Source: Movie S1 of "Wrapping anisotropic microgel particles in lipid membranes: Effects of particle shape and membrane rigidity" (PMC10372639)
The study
The authors mix soft core-shell microgel particles (polystyrene core, PNIPMAM shell), spherical or stretched into ellipsoids, with giant unilamellar vesicles of different lipid compositions, and image how particles and membrane interact. There are no cells; everything is synthetic and in water.

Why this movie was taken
It is one of three time-resolved recordings (S1 to S3) of MG2 microgels, ellipsoids with aspect ratio about 2, added to vesicles made of DOPC, a lipid that forms a fluid, liquid-disordered membrane. Green is Alexa 488 on the microgels; red is the rhodamine lipid Liss Rhod PE in the membrane. Single panel. Confocal z-stacks (1 µm steps over 16 µm) were taken at each position every 11.9 s and deconvolved; whether a slice or a projection is shown is not stated. The printed clock reads 00:00:00 in the first frame and 00:00:12 in the last usable one; how the file's four frames map onto the 11.9 s interval is unclear. The scale bar length is not given.

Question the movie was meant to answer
How are the ellipsoidal particles positioned and oriented relative to the vesicle membrane over time?

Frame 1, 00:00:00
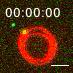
The system is a synthetic model of the first step of particle uptake, with no cells or proteins to drive it. A giant vesicle of DOPC forms a fluid lipid membrane, traced by rhodamine lipid, and ellipsoidal microgels carrying Alexa 488 diffuse around it. A microgel that touches the membrane can gain adhesion energy, but to wrap it the membrane must pay to bend and, if it is tense, to draw in area against that tension. An ellipsoid adds a choice: in simulations of elongated particles, shallow contact favours lying on the flatter flank, whereas deep wrapping favours standing tip-first (PMC9933614). The movie asks which position and orientation the particles adopt.

At this moment one Alexa 488 spot sits at the vesicle rim, overlapping the rhodamine membrane, and a microgel lies just outside with no visible membrane around it, so it is probably unbound. The rim spot is broader and about twice as bright as the free microgel, so it may hold two particles. Overlap fits adhesion or partial wrapping, but a projection could also superimpose them. Neither spot's long axis is clearly resolved. The vesicle is closed and slightly oval. Its membrane band is far thicker than a bilayer and, relative to vesicle size, about one and a half times as broad as in the two companion recordings. Blur alone may therefore not explain it. The band also splits in two a short way along the rim from the bound spot, perhaps from a second lamella or membrane at another depth.

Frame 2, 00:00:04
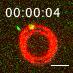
The spot at the rim has moved along the vesicle, by roughly a fifteenth of its circumference, and its Alexa 488 signal still overlaps the rhodamine membrane. Staying on the rim while changing place favours real adhesion over chance superposition. A fluid DOPC bilayer lets lipids flow around an attached particle, so it may diffuse laterally. The vesicle's oval long axis has also turned by about 20 degrees in the same direction, however, so a turning or reshaping vesicle could have carried it. The rim spot has no resolved long axis, and no deep membrane pocket shows, so the degree of wrapping is still open.

The outer microgel has come closer and now appears as a clear ellipsoid, about twice as long as wide, its long axis within roughly 15 degrees of pointing at the vesicle centre and its near tip almost at the membrane. It carries no visible rhodamine coat, so this tip-first pose is more likely a moment of tumbling, or the start of contact, than wrapping. Its rounder look earlier fits an axis tilted out of the plane. The split in the membrane band has not followed the rim spot, which has moved into its sector, so wrapping probably does not cause it and the vesicle has not simply turned as a rigid body.

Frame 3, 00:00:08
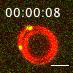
Both Alexa 488 spots visible now are on the vesicle, so the outer particle has probably been captured. No free ellipsoid remains where it was, and a second spot overlaps the rhodamine rim about a seventh of the way around. This newcomer is again about half as bright as the first rim spot, as the free ellipsoid was, which fits one microgel that has landed. Diffusion through water followed by adhesion could cover that distance, but the landing is not seen, and the spot could instead be another particle entering from a different depth.

The newcomer is slightly elongated, with its apparent long axis within about 10 degrees of the membrane, which hints at flank-on attachment and suggests the tip-first pose was transient. The first rim spot is a weaker guide: it is longer and broader than a single ellipsoid, perhaps because it holds two, and its axis lies some 25 to 30 degrees off the rim. It has drifted slightly back along the rim. Both spots sit at the membrane's outer edge without a resolved pocket or full rhodamine coat, which fits adhesion or shallow wrapping better than engulfment.

The vesicle's oval long axis has also swung back by about 20 degrees, toward the newcomer's side, suggesting a soft, fluctuating membrane or a rocking oval vesicle. The split in the band has moved much farther than the first rim spot, so simple rigid rotation of the whole vesicle is unlikely.

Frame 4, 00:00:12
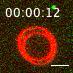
No microgel is still seen on the vesicle rim: both Alexa 488 spots have gone, and the only clear microgel now lies free in the water, most of a vesicle diameter from the nearest old attachment site and without a rhodamine coat. Adhesion may have been weak enough for thermal motion to undo it, with this particle being one that let go. It could equally be a new arrival, while the bound particles slid over the fluid DOPC surface to a depth not shown. In two companion recordings of the same mixture a microgel that reached the rim was still there in the last frame, so release should not be preferred over sliding out of view.

Complete uptake is not supported, because an engulfed microgel should keep its Alexa 488 signal, and none appears in the lumen. Bleaching is an unlikely cause with a free particle this bright. The vesicle keeps its size and its oval outline, with no pocket or lasting dent at either site, as expected if contact was shallow. The membrane band is split both where it was split at the start and near the first particle's last site. This fits a second lamella or tilted membrane better than a mark left by one particle. Lasting attachment and a preferred flank-on pose remain unproven here.

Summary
This synthetic system isolates the physics of particle uptake. A microgel touching a DOPC vesicle gains adhesion energy, while to wrap it the membrane pays to bend and, if tense, to draw in area against that tension. The fluid bilayer lets an attached particle slide, and an ellipsoid can lie on its flank or stand on its tip.

At 0 s one Alexa 488 spot, bright enough to be two microgels, overlapped the rhodamine membrane at the rim and a single microgel lay outside. By 4 s the rim spot had shifted about a fifteenth of the way around, still overlapping the membrane, and the outer microgel pointed its long axis roughly toward the vesicle with its near tip almost at the membrane. At 8 s two spots sat at the rim, the second probably captured from outside, although no landing was seen. At 12 s neither remained visible there, and an uncoated microgel lay free in the water. Weak adhesion with release, or sliding to an unseen depth, would explain this. The membrane stayed closed, with no resolved pocket and no microgel in the lumen, so the movie gives no evidence of uptake.

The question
The movie answers this partly for position and poorly for orientation. Microgels occurred outside the vesicle or at its outer edge, never visibly inside. One spot overlapped the rim at 0, 4 and 8 s and two did at 8 s, but none at 12 s, so lasting attachment is not shown. The only clear long axis, at 4 s, belonged to an apparently unbound particle pointing roughly tip-first toward the vesicle. At 8 s the newcomer was slightly elongated along the membrane, which hints at flank-on contact; the other rim spot lay oblique to it and may be more than one particle. Four frames with uncertain depth and particle identity cannot establish a preferred orientation or degree of wrapping.

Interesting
1. The membrane band is about one and a half times as broad, relative to vesicle size, as in the two companion recordings, and it splits locally: in one sector at 0 and 4 s, farther toward the second microgel at 8 s, and in both places at 12 s. A second, mobile lamella or inner vesicle could cause this and would change the bending cost of wrapping. Confidence is low to moderate, because projection or a tilted membrane could mimic it. Single z-slices and a lamellarity test, such as quenching the outer leaflet, would check.

2. Rim microgels change place and then vanish from view, which could mean weak, reversible adhesion with lateral diffusion. Confidence is moderate for movement, though a turning vesicle could contribute, and low for release, since microgels at the rim in the companion recordings stayed to the last frame. Faster volumetric tracking of individual particles, repeated at different adhesion strengths, would separate detachment from sliding out of view.

3. The vesicle's oval outline changes: at 4 s its long axis is turned by about 20 degrees and it is slightly rounder, and by 8 s it has swung back. Low tension may permit such fluctuations, which would make wrapping cheaper. Confidence is low, since rotation of an oval vesicle or a depth change could look similar. Flicker spectroscopy, or micropipette aspiration to set tension, with particle-free controls, would test it.

